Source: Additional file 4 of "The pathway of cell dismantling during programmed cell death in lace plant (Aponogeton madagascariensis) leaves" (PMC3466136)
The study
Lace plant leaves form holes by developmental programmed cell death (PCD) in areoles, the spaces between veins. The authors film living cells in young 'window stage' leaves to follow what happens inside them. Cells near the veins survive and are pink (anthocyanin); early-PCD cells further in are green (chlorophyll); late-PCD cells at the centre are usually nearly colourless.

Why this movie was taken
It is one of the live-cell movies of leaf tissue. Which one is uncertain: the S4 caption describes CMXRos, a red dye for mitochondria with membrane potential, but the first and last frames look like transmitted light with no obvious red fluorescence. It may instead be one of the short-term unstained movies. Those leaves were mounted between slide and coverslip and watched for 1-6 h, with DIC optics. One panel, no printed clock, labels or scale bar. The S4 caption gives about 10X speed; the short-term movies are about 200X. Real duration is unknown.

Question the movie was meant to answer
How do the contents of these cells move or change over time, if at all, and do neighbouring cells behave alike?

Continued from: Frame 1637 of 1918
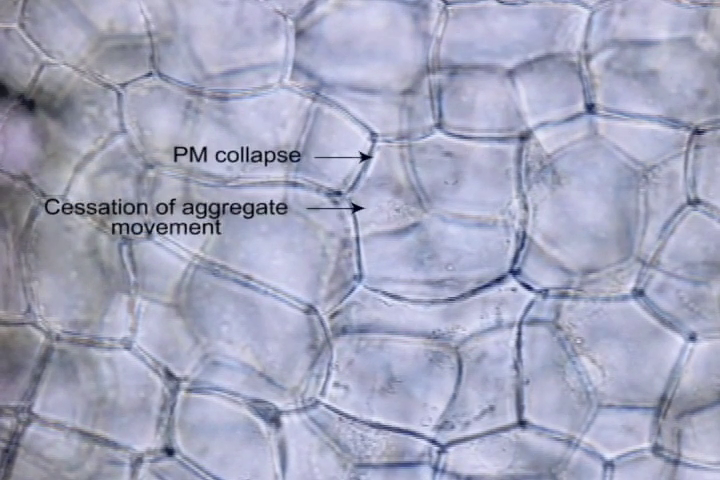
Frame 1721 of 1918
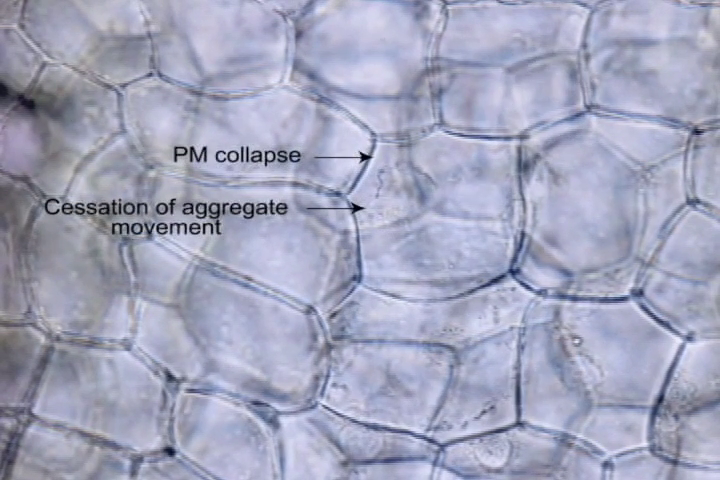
The central cell's plasma membrane crumples away from its upper left wall. A thin, wavy line stands clear of the wall beside the "PM collapse" arrow within the first fifth of the interval, joined by a dark crease that folds deeper into the cell. A slack membrane folds this way once nothing presses it against the wall, whereas plant walls stay smooth; a wrinkled tonoplast remnant could look similar. The granules by the other arrow, spread into a thin patch, come to rest within the first few steps and then keep their places, as material trapped on a collapsed membrane would. A few specks above the lower wall still shift.

Other cells now change as well. Several deeper cells, under the cell below and under the upper parts of the central cell and its left neighbour, alter their outlines one after another, each abruptly and within its own borders. Patchy, cell-by-cell change is not focus drift. It probably reports turgor loss spreading through the second layer, although membrane retraction is not resolved there. Rounded, nucleus-like bodies sharpen in two lower neighbours at the same time, perhaps lifted into focus. Debris in the cell below stays fixed.

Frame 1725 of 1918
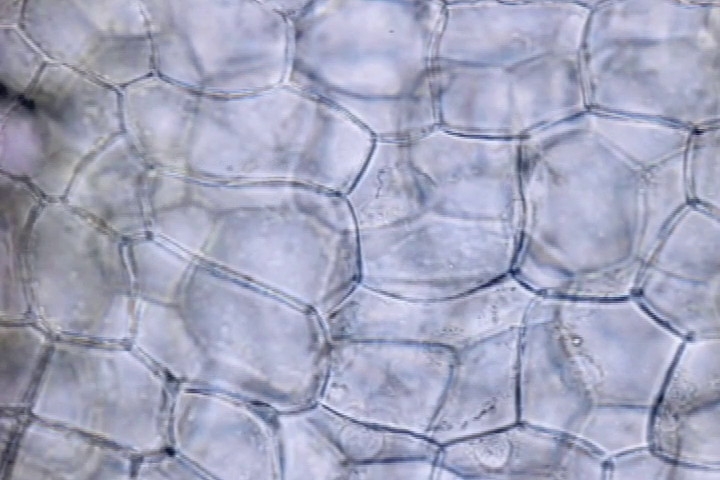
The central cell does not visibly change over these few frames; only the authors' markers disappear. The thin wavy line stays beside its upper left wall, the patch of granules lower down keeps its place, and its lower wall remains a shallow curve. That is what a slack plasma membrane in a cell without turgor should look like, with nothing left to press it back against the wall, but the step is too short to add to the evidence that movement has stopped.

The two neighbours on its left, no longer covered by labels, have smooth, well-defined upper-layer walls and no wrinkled line beside them. Among upper-layer cells in clear view, then, visible membrane collapse is still confined to the central cell and the cell below rather than crossing every shared wall. A membrane lying flat against its wall could not be seen, and the deeper cells beneath have already changed outline, so the health of these neighbours is not established.

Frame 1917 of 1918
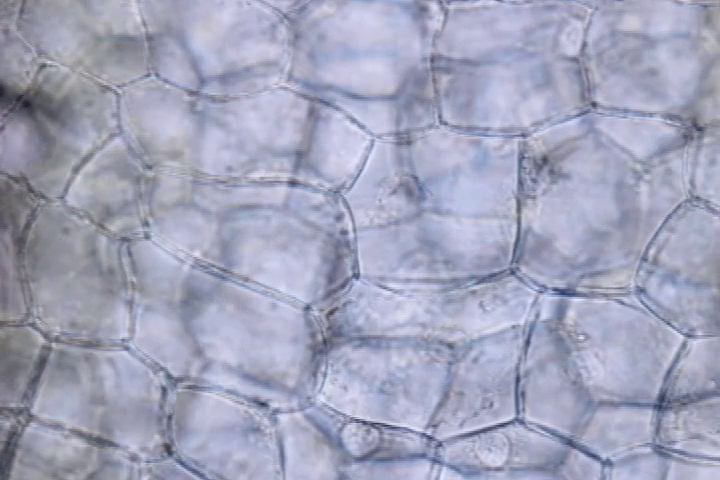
The central cell stays collapsed to the end, and its membrane remains shrink into a crumpled mass. The wavy line beside its upper left wall persists for more than half of the interval, shortening and thickening before it grows faint, while a folded, dark patch gathers just inward, above the crossing line. The granule patch below it stays where it came to rest. The lower wall flattens further, with no sign of regained turgor.

The deeper layer keeps changing cell by cell. Beneath the right-hand neighbour, the smooth, polygonal outline of a deeper cell draws inward and turns wavy and irregular around mid-interval, which probably shows its protoplast collapsing. Near the end, deeper cells beneath the left-hand neighbours gain doubled, blurred edges, probably the same process beginning. In the right-hand neighbour itself, a granule-ringed oval, probably the nucleus with its chloroplasts, emerges against the shared wall, then blurs; no wrinkled membrane shows there. Some late softening affects the whole field and is probably focus.

Collapse therefore proceeds in individual cells, at different times and in both layers, rather than as a single synchronous event.

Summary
In these pale, late-PCD lace plant cells, probable nuclei sit ringed by chloroplasts (authors' label, frame 77) while a compact organelle aggregate stirs in each of many cells from frame 1. The central aggregate wanders near one junction without lasting direction until its cell collapses. Labels and events fit the authors' caption on aggregates ceasing Brownian motion, not the CMXRos caption.

The cell below loses turgor first. Between about 833 and 869 its walls shift and dark granules gather at its corners, then peel away as a slanting row; its nucleus flattens and fades by 1285. From about 1425 to 1513 the central cell bulges into it, and its perinuclear chloroplast arc then thins. Between 1589 and 1593 all the central cell's walls move inward at once. Membrane folds appear from 1625, its aggregate spreads and rests by about 1645, and a wavy membrane stands off the wall by 1653. Deeper cells then change outline one by one to the end. Tonoplast rupture itself is never visible, and frames cannot be converted to real time.

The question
Yes, contents move, but unequally. Aggregates and lone specks jostle continually, with no memory of direction over successive steps, which fits Brownian motion, probably in the vacuole (as suggested in PMC3118178), better than directed transport. Most perinuclear chloroplast groups hold position.

Neighbours share the behaviour but not its timing. Aggregates come to rest near 745 in the right-hand neighbour of the cell below, near 1321 in the central cell's right-hand neighbour, and at about 1645 in the central cell; the group in the cell below was already still after the break in recording at 269. The first two stop without visible collapse. Turgor loss comes near 850 in the cell below and 1590 in the central cell. Sparse sampling, a refocus at 269, unknown depth and possible mounting stress limit these conclusions.

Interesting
1. The shared wall bulges, then recoils in one step (1425–1593). It may act as a pressure gauge, showing that the central cell stayed sealed until its membranes failed together or nearly so. I am confident of turgor loss, less so of active swelling. Tonoplast and plasma membrane markers with propidium iodide could order the failures.

2. The cell below lost turgor (about 850) long before the central cell bulged into it (1425). Lost support might stretch a neighbour's tonoplast and hasten its death, or both cells may follow their own schedules. Confidence is low: this is one pair. Laser-ablating single cells and timing neighbours' collapse against unablated controls would test it.

3. Aggregates stop in two neighbours with no collapse (745, 1321), but only after turgor loss in the central cell (about 1645). Resting may therefore mean sticking to a membrane rather than death of the cell. Confidence is moderate. Full-rate particle tracking with a tonoplast marker, with and without latrunculin, could separate adhesion, Brownian motion and actin transport.

